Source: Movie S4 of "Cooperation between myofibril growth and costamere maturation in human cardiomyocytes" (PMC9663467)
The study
The authors use cardiomyocytes derived from human induced pluripotent stem cells to study sarcomeres and costameres (the adhesions that link sarcomeres to the extracellular matrix) after cell seeding. They also compare cells grown for 48 h on polyacrylamide hydrogels of 10 kPa and 40 kPa.

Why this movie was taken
It is an example of the live recordings used for sarcomere analysis, in which the position of individual Z-lines is tracked by software. The cells come from the mEGFP-tagged ACTN2 WTC line, so green marks sarcomeric α-actinin, a Z-line protein (488 nm excitation). Single panel, one cell. Recorded at 20 frames per second; the printed clock runs from 0.00 to 5.35 s. A white scale bar is shown, but its length is not stated. Which hydrogel stiffness this cell was on is not stated. No drug treatment is mentioned.

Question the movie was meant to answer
How do the α-actinin-labelled Z-lines behave over a few seconds in a live cell, and do their positions or spacing change, when and where?

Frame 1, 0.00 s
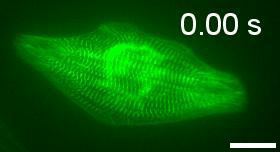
This is a single human iPSC-derived cardiomyocyte that has built a well-organised contractile apparatus. mEGFP-α-actinin marks its Z-lines, where α-actinin crosslinks actin filaments from neighbouring sarcomeres, so the distance between successive stripes is sarcomere length. In cardiomyocytes generally, an action potential raises cytosolic Ca2+, troponin releases its block on actin, and myosin pulls Z-lines together; as Ca2+ is cleared, titin and the stretched adhesions help restore their spacing. Costameres pass the force to the matrix, so substrate stiffness influences how far sarcomeres can shorten. The recording asks whether, when and where Z-lines move over a few seconds.

Here the myofibrils run mostly along the cell's long axis, with regular Z-lines stacked across them and roughly aligned between neighbours. Toward both tapered ends the stripes give way to smoother, continuous α-actinin-containing bundles, probably less mature or stress-fibre-like cables that anchor the myofibrils to end adhesions. The brighter central mass probably reflects a thicker region around the nucleus, with myofibrils and diffuse α-actinin above and below focus. Crisp striations do not show that the cell is at rest, because slowly moving sarcomeres also stay sharp in a short exposure. The phase of the beat has to come from how Z-line spacing changes over time.

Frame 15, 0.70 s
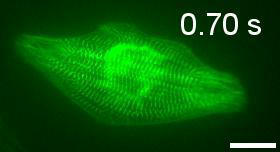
The cell finishes relaxing from a beat that began before the recording, rests briefly, then contracts. Z-lines on both sides of the nucleus drift outward until about 0.35 to 0.45 s, and sarcomeres along the upper flank beside the blunt end lengthen by about 3%, so the recording opened in late relaxation. Shortening starts at 0.55 to 0.60 s. By 0.70 s those flank sarcomeres are about 7 to 8% shorter, and Z-lines from both halves have converged on the nucleus by up to about half a sarcomere length. Other iPSC cardiomyocytes with tagged α-actinin shorten by about 9% (PMC6485312). The speed fits a twitch, probably triggered by Ca2+ release, though neither voltage nor Ca2+ is recorded.

The sarcomeres do not shorten in unison. Those over the presumed nucleus shorten by about 6% by 0.60 s while the myofibrils between nucleus and blunt end are slightly stretched; by 0.70 s the order reverses. Stronger or earlier-activated sarcomeres probably pull on their neighbours in series. The end edges barely move, so their adhesions appear to hold and the smooth end bundles are stretched. The upper edge indents beside both ends as the Z-lines beneath converge, so the concavity need not mean weak adhesion there.

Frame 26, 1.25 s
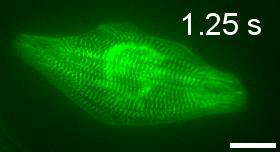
The cell reaches peak shortening and then relaxes. Flank sarcomeres are shortest, about 8% below rest, at 0.75 to 0.80 s; those between nucleus and blunt end lag, reaching about 8 to 10% at 0.85 s. By 0.90 s the flank sarcomeres are already lengthening, Z-line displacement has halved by about 1.0 s, and by 1.25 s the cell is nearly back to its resting shape. The indented edge beside the blunt end straightens over the same period, and both end edges recover their small inward shift.

Shortening takes about 0.2 s and re-lengthening about 0.5 s. Such asymmetry is typical of cardiomyocytes: Ca2+ release is abrupt, but SERCA and the Na+/Ca2+ exchanger clear it more slowly and crossbridges take time to detach. Titin and the strained substrate probably push and pull the Z-lines back. Sarcomeres over the presumed nucleus are already at or slightly beyond resting length at 0.80 s, while their neighbours are at their shortest, so they are probably being pulled out by them. The α-actinin signal there also falls by about 1% relative to the rest of the cell as it relaxes, perhaps because the thickened cell flattens; the larger overall dimming is bleaching, not α-actinin loss.

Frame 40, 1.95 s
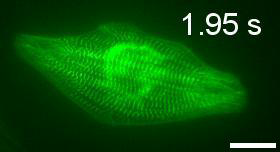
The cell rests for only about 0.15 s and then beats again. Z-lines on both sides of the nucleus sit at their resting positions from about 1.30 to 1.45 s, then converge on the nucleus from 1.45 to 1.50 s. Flank sarcomeres beside the blunt end are shortest, again about 8% below rest, at about 1.65 s, and those between nucleus and blunt end follow at 1.70 to 1.75 s. By 1.95 s the cell is past half-relaxation: flank sarcomeres are only about 2% short and the Z-lines have a little under half their displacement left.

This second recorded twitch begins about 0.9 s after the first and repeats its pattern: perinuclear sarcomeres shorten first, by about 6%, and are back near resting length while the rest of the cell is at its shortest. A repeat in the same places suggests stable differences in strength, load or activation along the myofibrils rather than chance. The Z-lines returned to the same positions between the two beats, so the deformation looks largely elastic, as expected if titin and the strained substrate return part of the contractile work and the adhesions do not slip.

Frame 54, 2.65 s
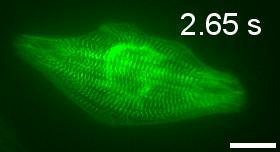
The cell finishes relaxing, rests, and contracts for a third time in the recording. Z-lines reach their resting positions by about 2.20 s and hold them until 2.35 s. They then converge on the nucleus from 2.35 to 2.40 s. Flank sarcomeres beside the blunt end are shortest, nearly 8% below rest, at about 2.55 s, and at 2.65 s they are still about 7% short, so the contraction is just past its peak there while the myofibrils between nucleus and blunt end are still shortening.

The early tug between sarcomeres is strongest in this beat: at 2.45 s the perinuclear sarcomeres are about 8% short while those just toward the blunt end are stretched by about 7 to 9%, before shortening in turn. Both end edges shift inward by only about a tenth of a sarcomere length, so their adhesions hold.

The successive intervals are both about 0.91 to 0.92 s, roughly 66 beats per minute. Spontaneous beating at about this rate is common in iPSC cardiomyocytes on polyacrylamide gels (0.91 ± 0.38 Hz in PMC13574337), so pacing is not needed to explain it, though external stimulation is not ruled out.

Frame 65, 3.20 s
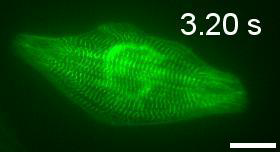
The cell completes the relaxation of its third recorded twitch. Flank sarcomeres beside the blunt end re-lengthen from about 7% short at 2.65 s to about 2% at 2.85 s, then creep back to rest. Sarcomeres between nucleus and blunt end lag by about 0.1 s and are still 7 to 8% short at 2.75 s. By about 3.15 to 3.20 s the Z-lines on both sides of the nucleus are back at their resting positions and the indented upper edge has straightened.

Both ends slide slightly outward as the Z-lines separate. The blunt end is therefore not rigidly fixed: it probably gives a little with the substrate or the bundles that anchor it, then recoils. Relaxation is again gradual, consistent with Ca2+ removal and crossbridge detachment limiting its pace. The α-actinin signal over the presumed nucleus eases back to its resting share of the cell's signal, as after the earlier beats, so its small rise during contraction is reversible. Thickening and flattening of the cell would explain this, although Z-lines packing together or moving through focus could also contribute.

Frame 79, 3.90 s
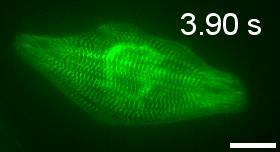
The cell beats a fourth time and is almost relaxed again by 3.90 s. Contraction starts at about 3.30 s, again after only a short rest. Flank sarcomeres beside the blunt end are shortest, about 8 to 9% below rest, at 3.45 to 3.50 s, and those between nucleus and blunt end reach about 10% at 3.55 s. Relaxation follows, and at 3.90 s flank sarcomere length is back at rest while Z-lines beside the nucleus keep about a fifth of their displacement.

The perinuclear sarcomeres again shorten first, by about 5% at 3.35 s, and are at rest length by 3.45 s while their neighbours are still shortening. The upper edge indents and straightens again beside both ends, and neither end drifts from beat to beat, so the costameres and end adhesions show no sign of slipping.

This onset comes about 0.90 s after the third, so three successive intervals now agree to within a few hundredths of a second. The rhythm is regular, and shortening is as large as in the earlier beats, which suggests that each rest is long enough for Ca2+ handling to recover. The steady loss of α-actinin signal across beats is bleaching and does not follow the contraction cycle.

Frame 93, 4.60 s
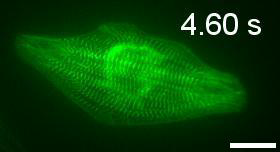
The cell completes its fourth relaxation, rests briefly, and fires a fifth twitch on schedule. Z-lines are at rest by about 4.10 s and begin to converge on the nucleus at 4.20 to 4.25 s. Flank sarcomeres beside the blunt end are shortest, about 8 to 10% below rest, at 4.40 s, and those between nucleus and blunt end follow at 4.45 to 4.50 s. By 4.60 s relaxation is well under way: flank sarcomeres are still about 4% short, and the upper edge has eased only partly.

Sarcomere shortening is at least as large as in the earlier beats, so this is a full contraction. The perinuclear sarcomeres lead once more, about 4% short at 4.25 s, and by 4.40 s they are slightly longer than at rest while the sarcomeres on either side are at their shortest. In other iPSC cardiomyocytes, sarcomeres in series compete in a similar tug-of-war that becomes more heterogeneous on stiffer gels (PMC13574337); that study stresses chance differences, whereas here the same regions lead and lag each time.

The interval since the fourth beat is about 0.93 s, so the cell keeps a steady rate of about 66 beats per minute. Spontaneous pacemaking would produce this, but timing alone cannot exclude stimulation.

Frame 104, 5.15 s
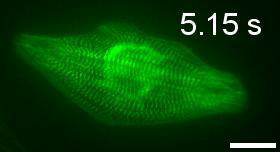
The cell completes its fifth relaxation, rests, and is just starting its sixth contraction. Flank sarcomeres beside the blunt end lengthen from about 4% short at 4.60 s to within about 1 to 2% of rest by 4.80 s. Z-lines on both sides of the nucleus reach their resting positions by about 5.00 s and hold them through 5.10 s, while the indented upper edge straightens and both ends slide slightly outward. The quick recovery followed by a slow tail is what falling crossbridge force, with titin and the strained substrate recoiling, would probably produce.

At 5.15 s the perinuclear sarcomeres are already about 5% shorter, those just toward the blunt end are stretched by about 2 to 3%, and the Z-lines beyond them have barely moved. This is the opening phase of every beat so far. The new contraction comes about 0.9 s after the fifth, so rest again lasts only 0.1 to 0.15 s at this rate. The α-actinin rim below the presumed nucleus, clear during the rest, is a reversible feature of relaxation and not a sign of protein loss.

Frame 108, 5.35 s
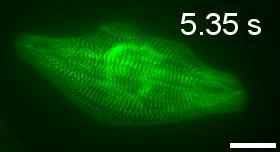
The cell carries its sixth contraction to its peak as the recording ends. After the perinuclear sarcomeres lead, Z-lines from both halves converge on the nucleus, and flank sarcomeres beside the blunt end are about 8 to 9% below rest at 5.30 s. At 5.35 s they are only just beginning to lengthen, whereas the sarcomeres between nucleus and blunt end are still shortening and the perinuclear ones are already back at or beyond resting length. The upper edge draws inward beside both ends, the end edges shift only slightly, and the adhesions hold.

This onset comes about 0.9 s after the fifth, like all the earlier intervals. The cell is therefore beating regularly, with no sign of a premature beat, and its shortening has not weakened over six contractions. Its relaxation is not recorded, but the time course up to the peak matches the other five. Neither voltage nor Ca2+ was recorded, so whether the rhythm comes from the cell's own pacemaking or from stimulation remains open.

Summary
This human iPSC-derived cardiomyocyte works as a set of sarcomere chains anchored mainly at its two ends. Myosin draws α-actinin-labelled Z-lines together, end adhesions resist, and titin and the strained substrate probably restore length. Ca2+ presumably triggers each twitch but was not recorded.

The cell opens part-way through a relaxation and is at rest by about 0.45 s. It then beats six times, with onsets at about 0.55, 1.45, 2.40, 3.30, 4.20 and 5.15 s. Successive beats are 0.89 to 0.93 s apart, about 66 per minute. Each shortens for about 0.2 s, relaxes over about 0.5 s and leaves only 0.1 to 0.2 s of rest. The sixth is at its peak when the recording ends.

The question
Z-lines move and their spacing changes in every beat. On both sides of the nucleus they converge on it by up to about half a sarcomere length and then return to the same positions. Sarcomeres along the upper flank beside the blunt end, and in the lower part of the cell toward the tapered end, shorten by about 8%; those between nucleus and blunt end shorten by about 7 to 10%, slightly later. Sarcomeres over the nucleus shorten by about 4 to 8% at the very start and are back near rest while the others peak. Spacing along the lower belly changes by only about 3% or less. The end edges move by about a tenth of a sarcomere length or less, so the smooth end bundles must stretch. Shortening does not decline, and nothing shows sarcomere loss or adhesion slippage. Absolute sarcomere length needs a known scale, and a stiffness effect cannot be judged from one cell.

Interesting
1. Sarcomeres take turns. The perinuclear ones lead in every beat, and those toward the blunt end are usually stretched by 2 to 9% before they shorten. Related tug-of-war behaviour is known in iPSC cardiomyocytes (PMC13574337), but there it is largely a matter of chance; here the order repeats, which suggests fixed regional differences in strength, load or activation. I am fairly sure of the order, less of the cause, since myofibrils over the nucleus may shift through focus. Faster imaging of single Z-lines with Ca2+ would test it.

2. The upper edge indents beside both ends at each beat, while the end edges barely move. It may simply follow the Z-lines converging beneath it, or carry fewer adhesions. Vinculin or talin imaging with traction force microscopy would separate these.

3. Perinuclear α-actinin signal rises by a few per cent as each contraction starts and falls back. The cell may thicken there and load the nucleus; contractile strain does reach the nucleus in cardiomyocytes (PMC12611788). Confidence is moderate, since packing of Z-lines and focus could contribute. Fast volumetric imaging with a nuclear label would tell. The slow dimming through the recording is bleaching.

